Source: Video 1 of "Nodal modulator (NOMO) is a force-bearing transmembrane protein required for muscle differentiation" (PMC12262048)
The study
The authors examine the structure of NOMO, a protein of the endoplasmic reticulum, whether it experiences mechanical force in cells, and whether it has a role in muscle. Most of the work is in cultured mammalian cells. For a whole-animal test they use C. elegans, knocking down the NOMO homolog nra-4 by feeding RNAi.

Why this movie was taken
It is the control condition of the motility assay. The worms carry myo-3p::myo-3::gfp, but the recording is bright field, so no fluorescence is shown. They were fed HT115(DE3) bacteria with the empty vector L4440 for two generations, synchronized by egg laying, and filmed on day 4 of adulthood (caption; the methods say 4-day-old young adults). They were placed in M9 liquid in a 3.5-cm plate and left for 30 s before recording. Single panel, 5–7 worms per recording, Leica M205FA stereo microscope, 7.8× magnification, 25 frames per second (400 frames would be about 16 s if none were dropped). No scale bar or clock. Motility was scored as body bends per second with WormLab software.

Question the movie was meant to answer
How do control-fed worms move in liquid, as a baseline for comparison with nra-4 RNAi worms?

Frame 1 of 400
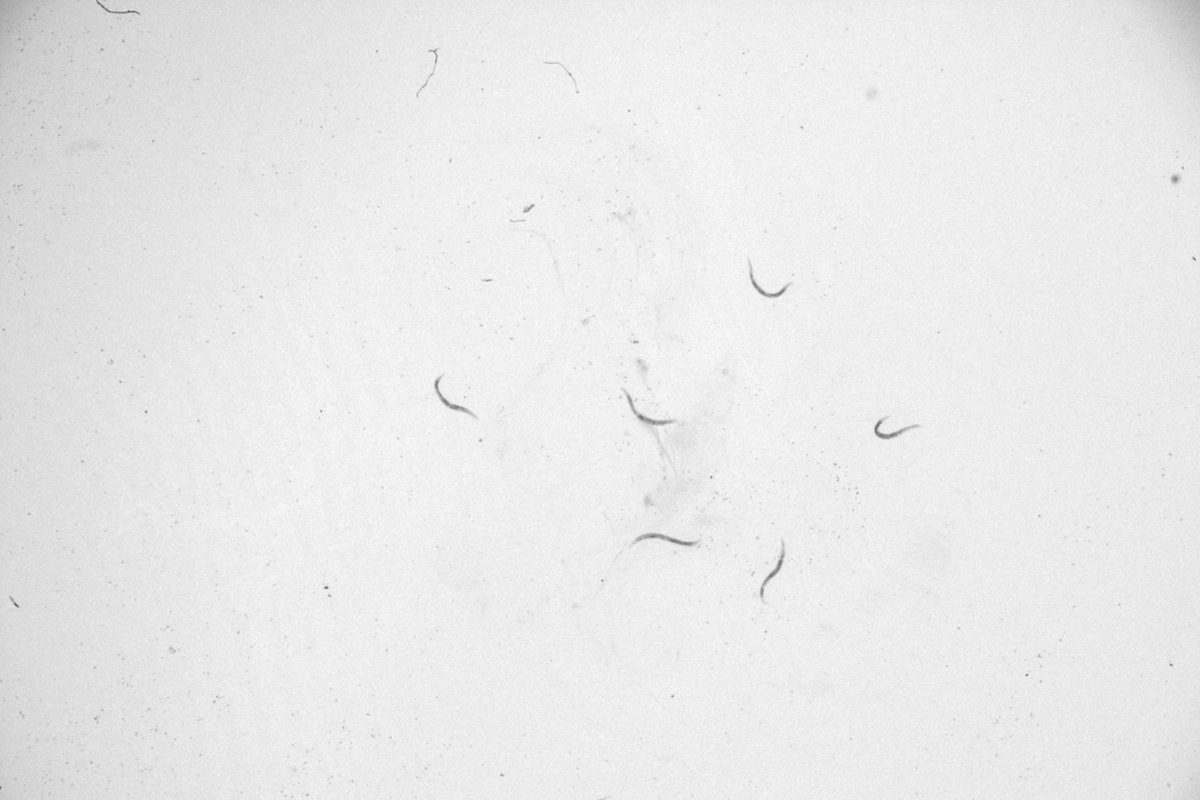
Six adult worms have been placed in liquid, and their swimming tests the whole motor chain. In *C. elegans*, cholinergic motor neurons excite body-wall muscle on one side while GABAergic neurons relax the opposite side. The muscle cells lie in dorsal and ventral strips and pull through attachments to the cuticle against a pressurized body, so shortening on one side bends the animal. In liquid, these contractions normally alternate as broad C-shaped bends, roughly one to two cycles per second in healthy young adults.

These controls received empty-vector bacteria, so NRA-4 should be intact, and their bending rate sets the baseline for knockdown. Slower bending after knockdown could reflect weakened muscle, but NRA-4 has also been linked to nicotinic receptor composition at the neuromuscular junction, so motility alone cannot separate the two.

The worms already hold different phases or depths of bending: two or three form open arcs, one is hooked tightly near one end, and two have shallow S-shapes with opposite curvature along the body. The muscle is therefore probably producing strong, regionally patterned contraction, with each worm keeping its own rhythm. A single frame cannot give rate or confirm active swimming, and sarcomeres are not visible in bright field.

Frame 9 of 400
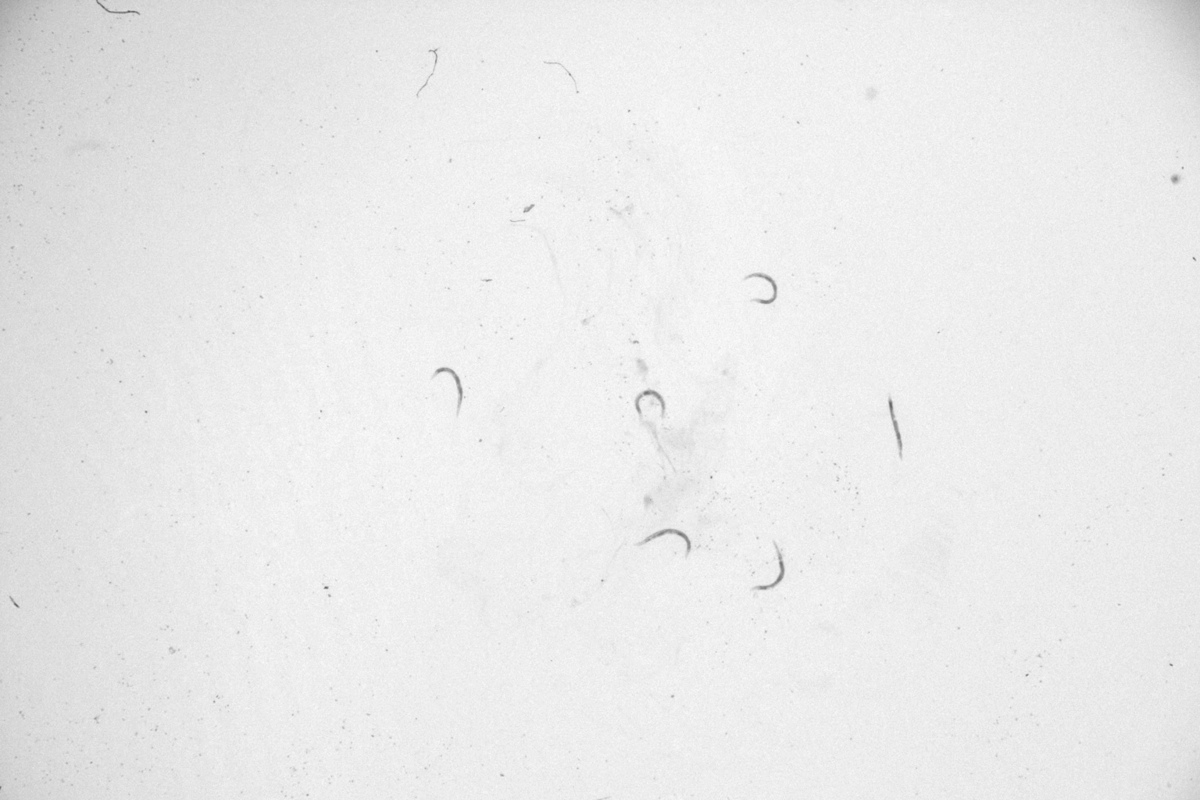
The worms are actively swimming: within about 0.3 s (if no frames were dropped), body-wall contraction switches sides in five of the six. The uppermost and central worms go from arcs through brief S-shapes into deep bends of opposite curvature, and the leftmost worm also reverses its bend. The rightmost relaxes from a tight hook to nearly straight, presumably midway between bends.

The S-shapes show that the reversal travels along the body. In the central worm the new bend appears at one end, then spreads until the body is nearly a ring. That end is probably the head: in forward swimming, motor neurons that sense bending ahead of them are thought to pass the bend backward, while GABAergic inhibition lets the opposite muscle lengthen.

A side-to-side reversal in roughly 0.2–0.3 s suggests about two full cycles per second, a brisk control rate, but the window is too short for a reliable value. The worms remain out of phase, so shared fluid motion is unlikely to drive the bending.

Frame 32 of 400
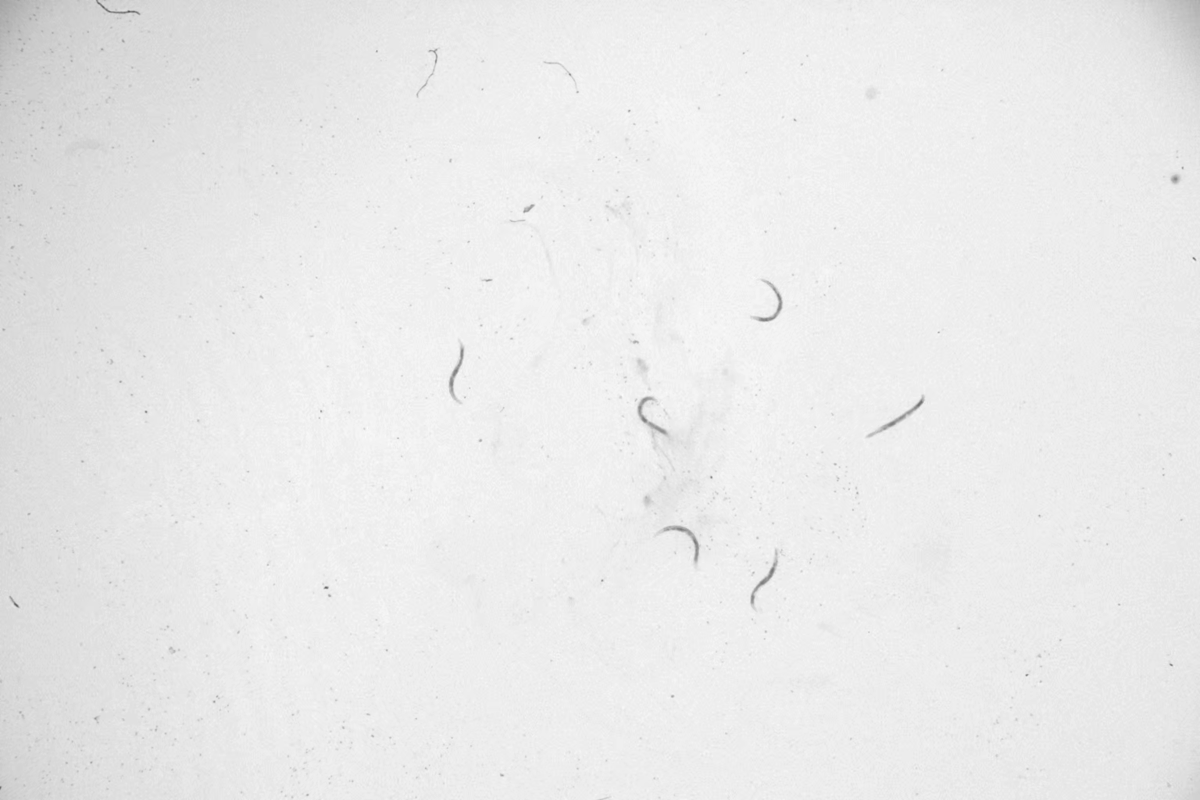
The motor circuit is now cycling steadily, though not at one speed: both lower worms repeat their shapes every 10–11 frames, about 2.4 full cycles per second if no frames were dropped, while the left worm takes 12–14 frames, near 1.9. Body-wall muscle on each side must therefore contract and relax within each cycle, so calcium release, reuptake and cross-bridge detachment are keeping pace. The similar periods with different phases fit rhythms generated separately within each worm.

The central worm breaks this pattern. After brief S-shapes, its leading end curls and stays bent to the same side for nearly 0.7 s, about three normal half-cycles, and the body is a closed ring for some nine frames (0.36 s) before it begins to open. Sustained one-sided excitation probably produced this coil, perhaps a reorienting turn, rather than muscle failure.

The rightmost worm hooks, turns its body axis, bends only weakly the other way, then appears nearly straight for several frames; it may be pausing, bending shallowly, or have rolled so its bends are seen edge-on.

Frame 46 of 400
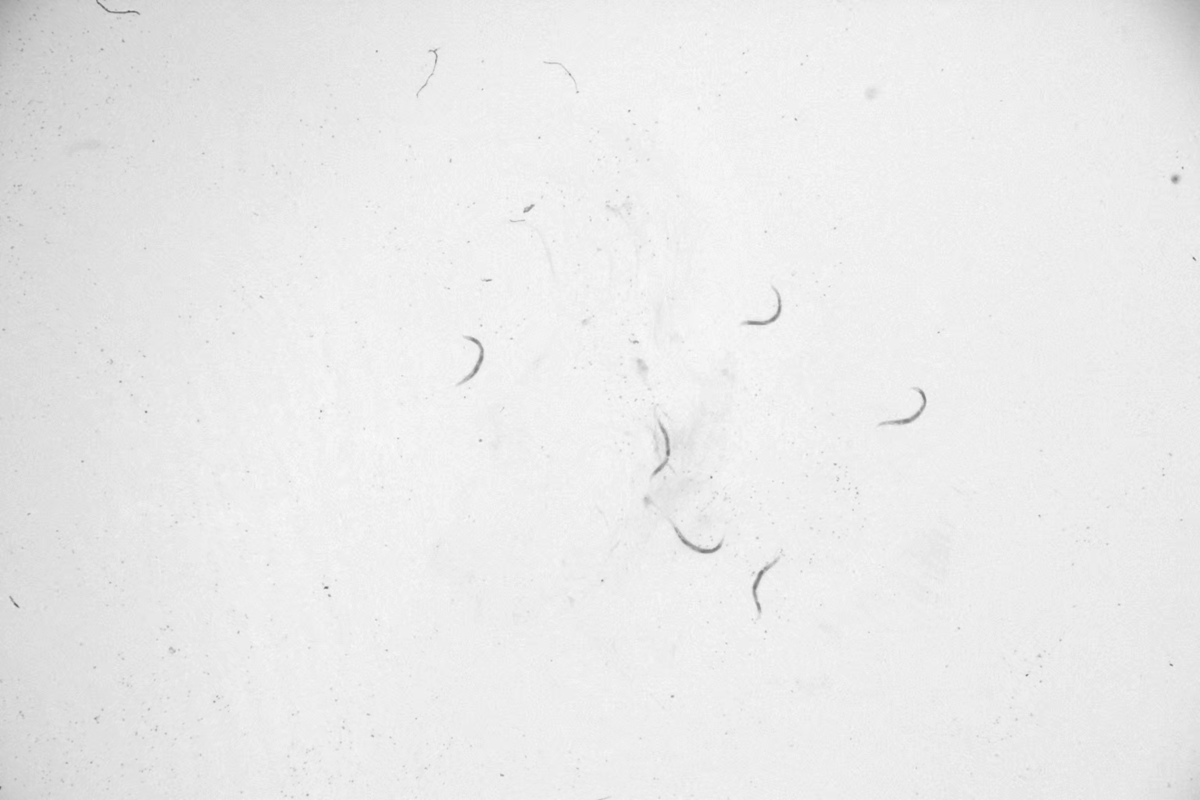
The motor circuit has returned the central worm to rhythmic swimming. Its coil opens through a shallow S, a weak bend to the other side and another deep C, then the S recurs about 10 frames later. This quick recovery shows that muscle on the coiled side can relax and be re-excited, so the coil was probably a transient change in motor command.

The rightmost worm's straight pose now looks like a passing phase rather than a pause: its end bends one way and then the other, and the near-straight shape returns after about 12 frames. The left worm has quickened to join the two lower worms at 10–11 frames per cycle, so these control worms run near 2.3–2.5 full cycles per second if no frames were dropped.

The uppermost worm curls almost into a ring on one side but bends only shallowly on the other. Drive to its dorsal and ventral muscles is probably briefly unequal, perhaps for steering, though body roll could contribute.

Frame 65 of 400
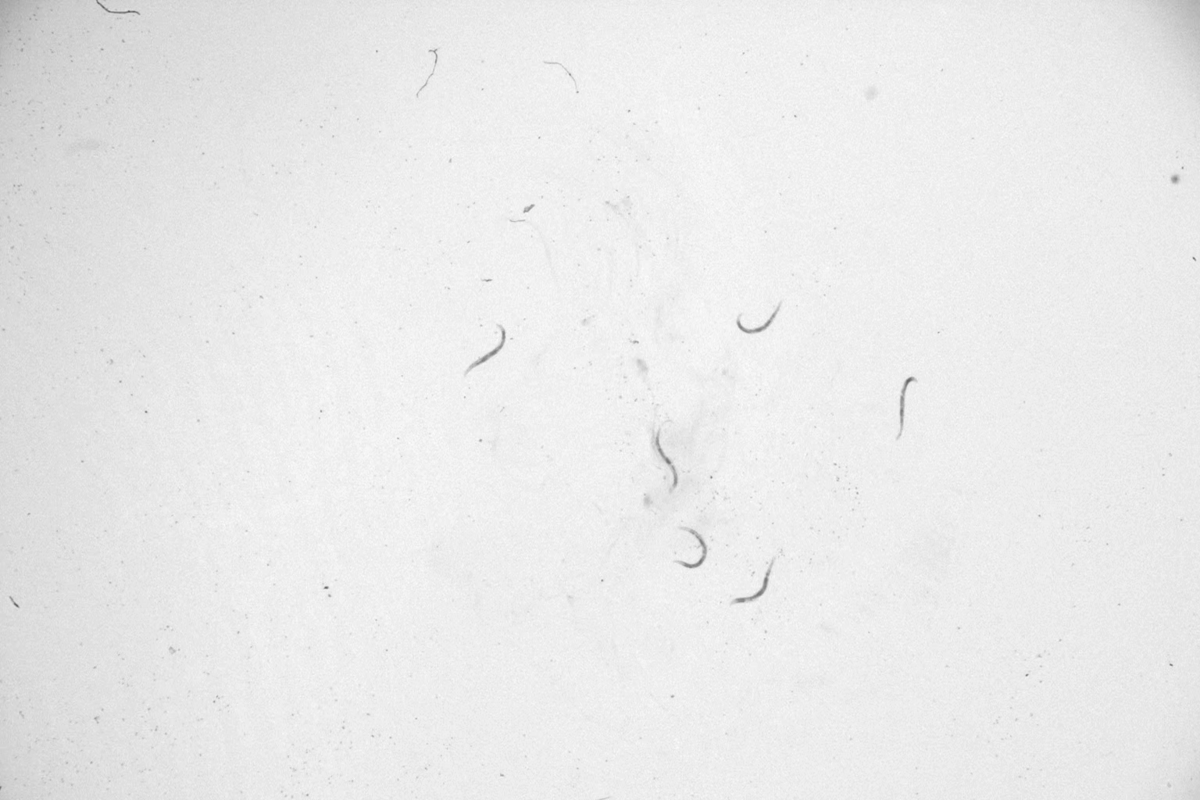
Basic swimming continues, but individual worms interrupt it with deep one-sided bends that turn them. The left and central worms hold their rhythm, repeating their shapes every 10 frames, about 2.5 cycles per second if no frames were dropped.

The rightmost worm instead tightens over about 0.25 s into a near-ring, then springs almost straight with its body axis rotated, and resumes with shallower bends. This supports the earlier idea that deep coils serve reorientation: ventral or dorsal drive probably outlasts its usual half-cycle, and then inhibition and relaxation release that side.

The lower-right worm does something milder. It stays in a deep U across two samples, so its cycle stretches to about 16 frames before the same S returns. The lower-middle worm also swings its axis while still alternating sides.

Muscle recovers promptly each time, which fits changing motor commands better than fatigue. A baseline rate must therefore average over steady strokes and turns, because a few slow cycles can lower one worm's score without any muscle weakness.

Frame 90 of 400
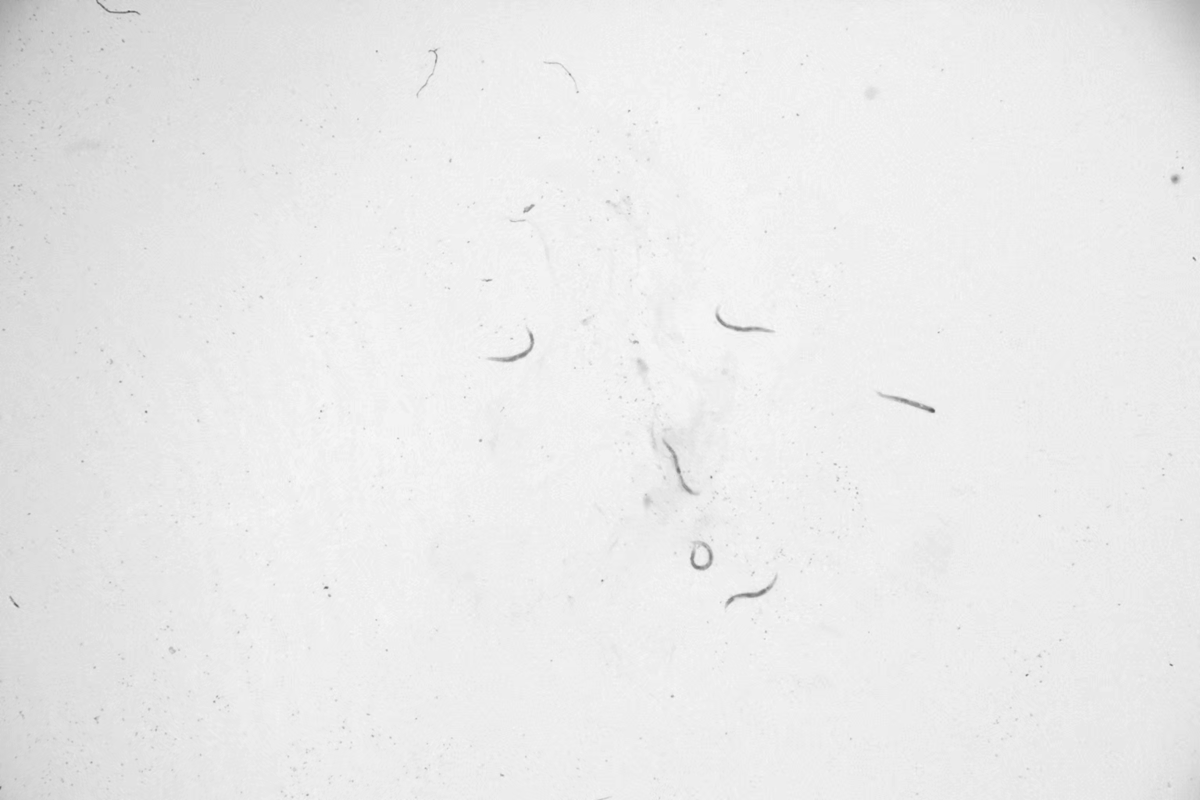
Steady swimming and turning continue side by side, and now the lower-middle worm coils. It completes one ordinary reversal, bends back, then its leading end keeps curling inward instead of switching sides, forming a ring that has stayed nearly closed for about 11 frames, over 0.4 s if no frames were dropped. Holding a ring requires sustained shortening on one side while the opposite muscle stays stretched, so motor drive there has probably outlasted its usual half-cycle. The coil has not yet opened, so its recovery and any change of heading remain unseen.

The rightmost worm folds into a hairpin and opens almost straight along a sharply rotated axis, then starts to fold the same way again. These folds begin about 12 frames apart, its ordinary cycle length, so the rhythm is probably still running while one side dominates. The opposite bend hardly shows, which fits either biased drive or a rolled body whose return stroke is seen edge-on.

The uppermost worm repeats its deep-one-side, shallower-other-side stroke every 12–14 frames, about 1.9 cycles per second. Its asymmetry thus lasts several cycles, longer than the brief imbalance proposed earlier.

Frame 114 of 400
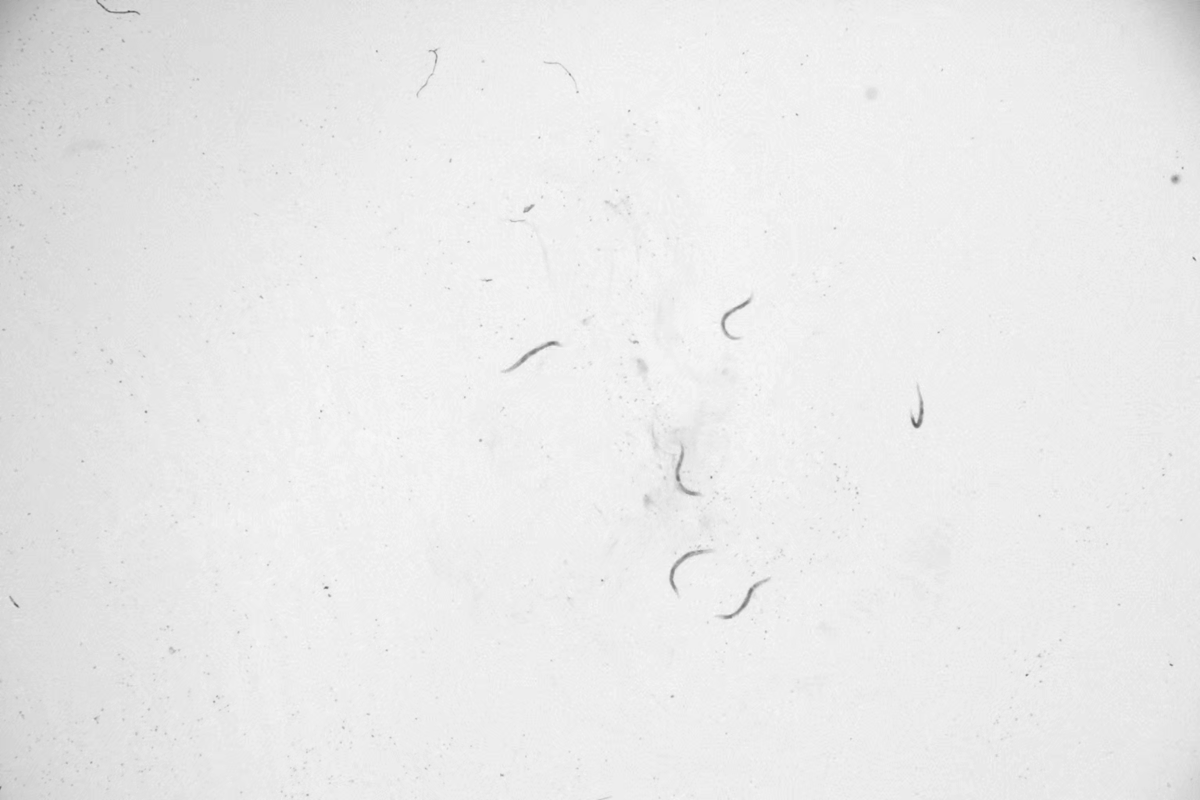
The lower-middle worm's coil now resolves: the ring opens within four frames, about 0.16 s if none were dropped, and side-to-side bending resumes. Such rapid release suggests that the shortened muscle relaxes promptly while opposing muscle and the elastic, pressurized body straighten the worm.

The uppermost worm then coils too. Its near-ring opens with the body axis turned by roughly a right angle, and it nearly closes on the same side again about 0.6 s later. Its persistent one-sided stroke may therefore be part of steering, with extra drive to one muscle side occasionally growing into a full turn.

The rightmost worm folds three times to the same side, 11–12 frames apart, with nearly straight shapes between, so it keeps a normal rhythm of just over two cycles per second. Its head end shortens to a dark spot before some folds, as if bending toward or away from the viewer. Body roll probably hides the return bends, which could make a two-dimensional score too low.

The left and central worms hold about 2.4 cycles per second. The lower-right worm is slightly faster at 9–10 frames per cycle, about 2.6, showing no fatigue so far.

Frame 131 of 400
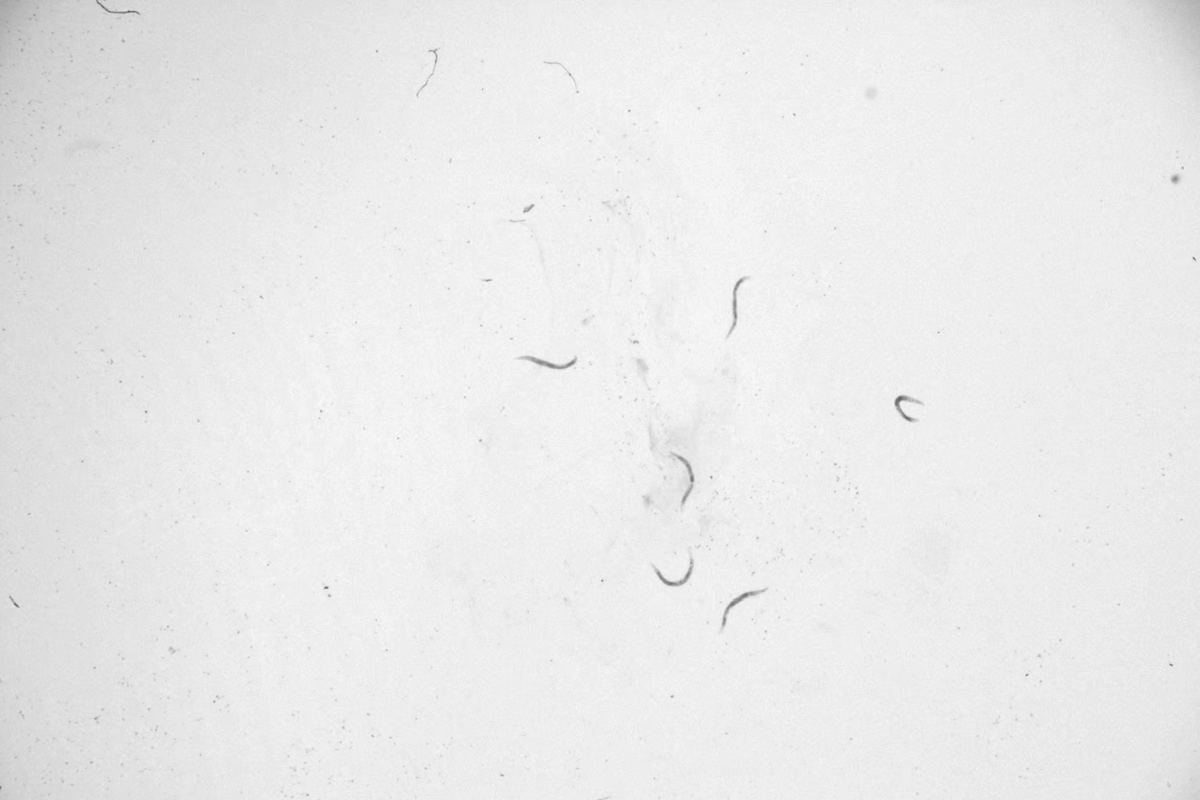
The control motor circuit settles into steadier two-sided swimming in most worms, and the uppermost worm recovers its balance. After its turn, it bends one way, passes through an S, and later bends about as deeply the other way, with the S recurring after 11 frames. Drive to its two muscle sides is therefore roughly even again, which favours a temporary steering command over lasting weakness on one side.

The central and lower-right worms repeat shapes about every 9–11 frames, or 2.3–2.7 cycles per second if no frames were dropped; the left worm varies from 10 to 13.

The lower-middle worm alternates again after its coil, then makes a deep U at the end; whether another turn follows is not yet clear.

The rightmost worm stays nearly straight for about 0.3 s, then folds again within about 0.12 s, this time toward the other side in view. Such rapid bending argues against muscle failure during the straight phase, although body roll still obscures which side contracts.

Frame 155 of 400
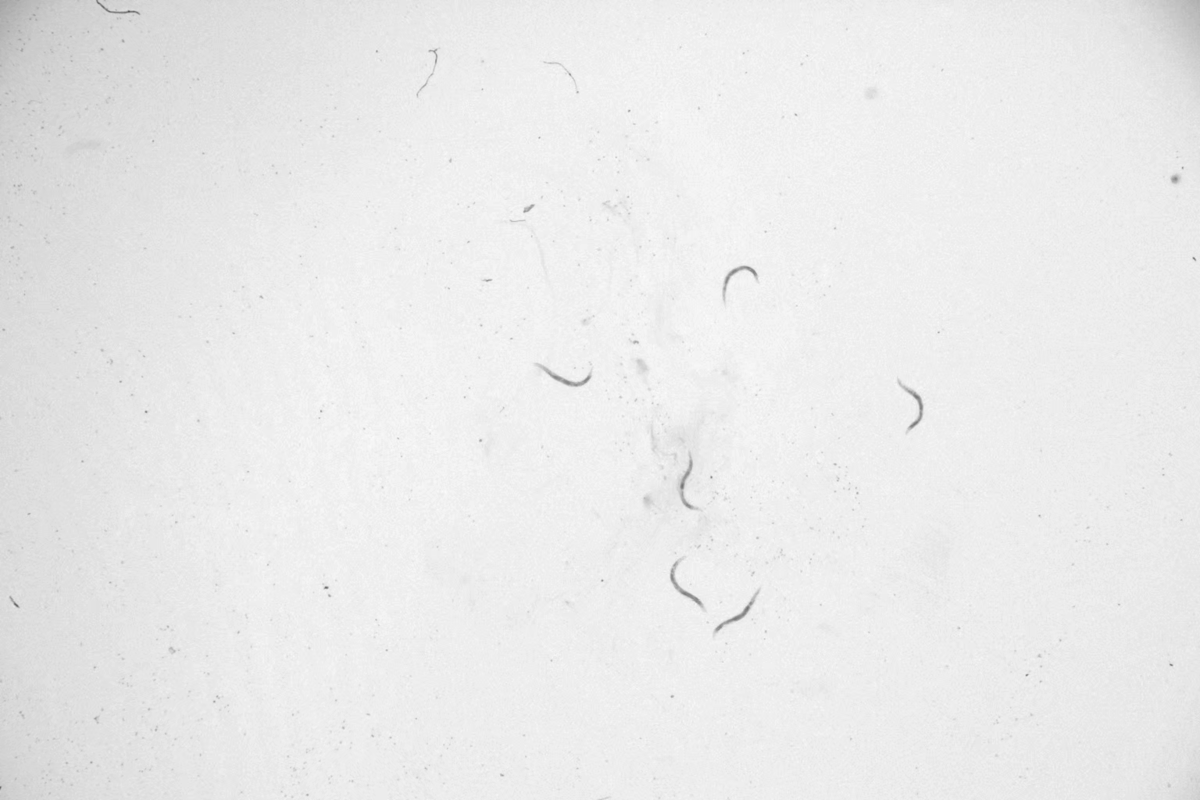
The motor circuit brings the rightmost worm back to plainly two-sided swimming. After its fold it opens, hooks one way, passes through a shallow S, and then makes C-bends of similar depth in opposite directions just four frames apart, about 0.16 s if none were dropped. Muscle on both sides can therefore shorten strongly, so its earlier folding and straightness probably came from turning commands and body roll rather than one-sided weakness.

The lower-middle worm's deep U does not close into another ring. It bends to the other side and holds that deep C for nearly 0.5 s, about twice a normal half-cycle, then switches sides, probably a milder steering stroke in which drive outlasts its half-cycle.

The central and lower-right worms repeat shapes every 9–11 frames, about 2.3–2.7 cycles per second. The left worm takes 12–13 frames for a cycle as one bend lasts longer, then returns to 10. That is normal stroke-to-stroke variation, and with bends still deep there is no sign of fatigue.

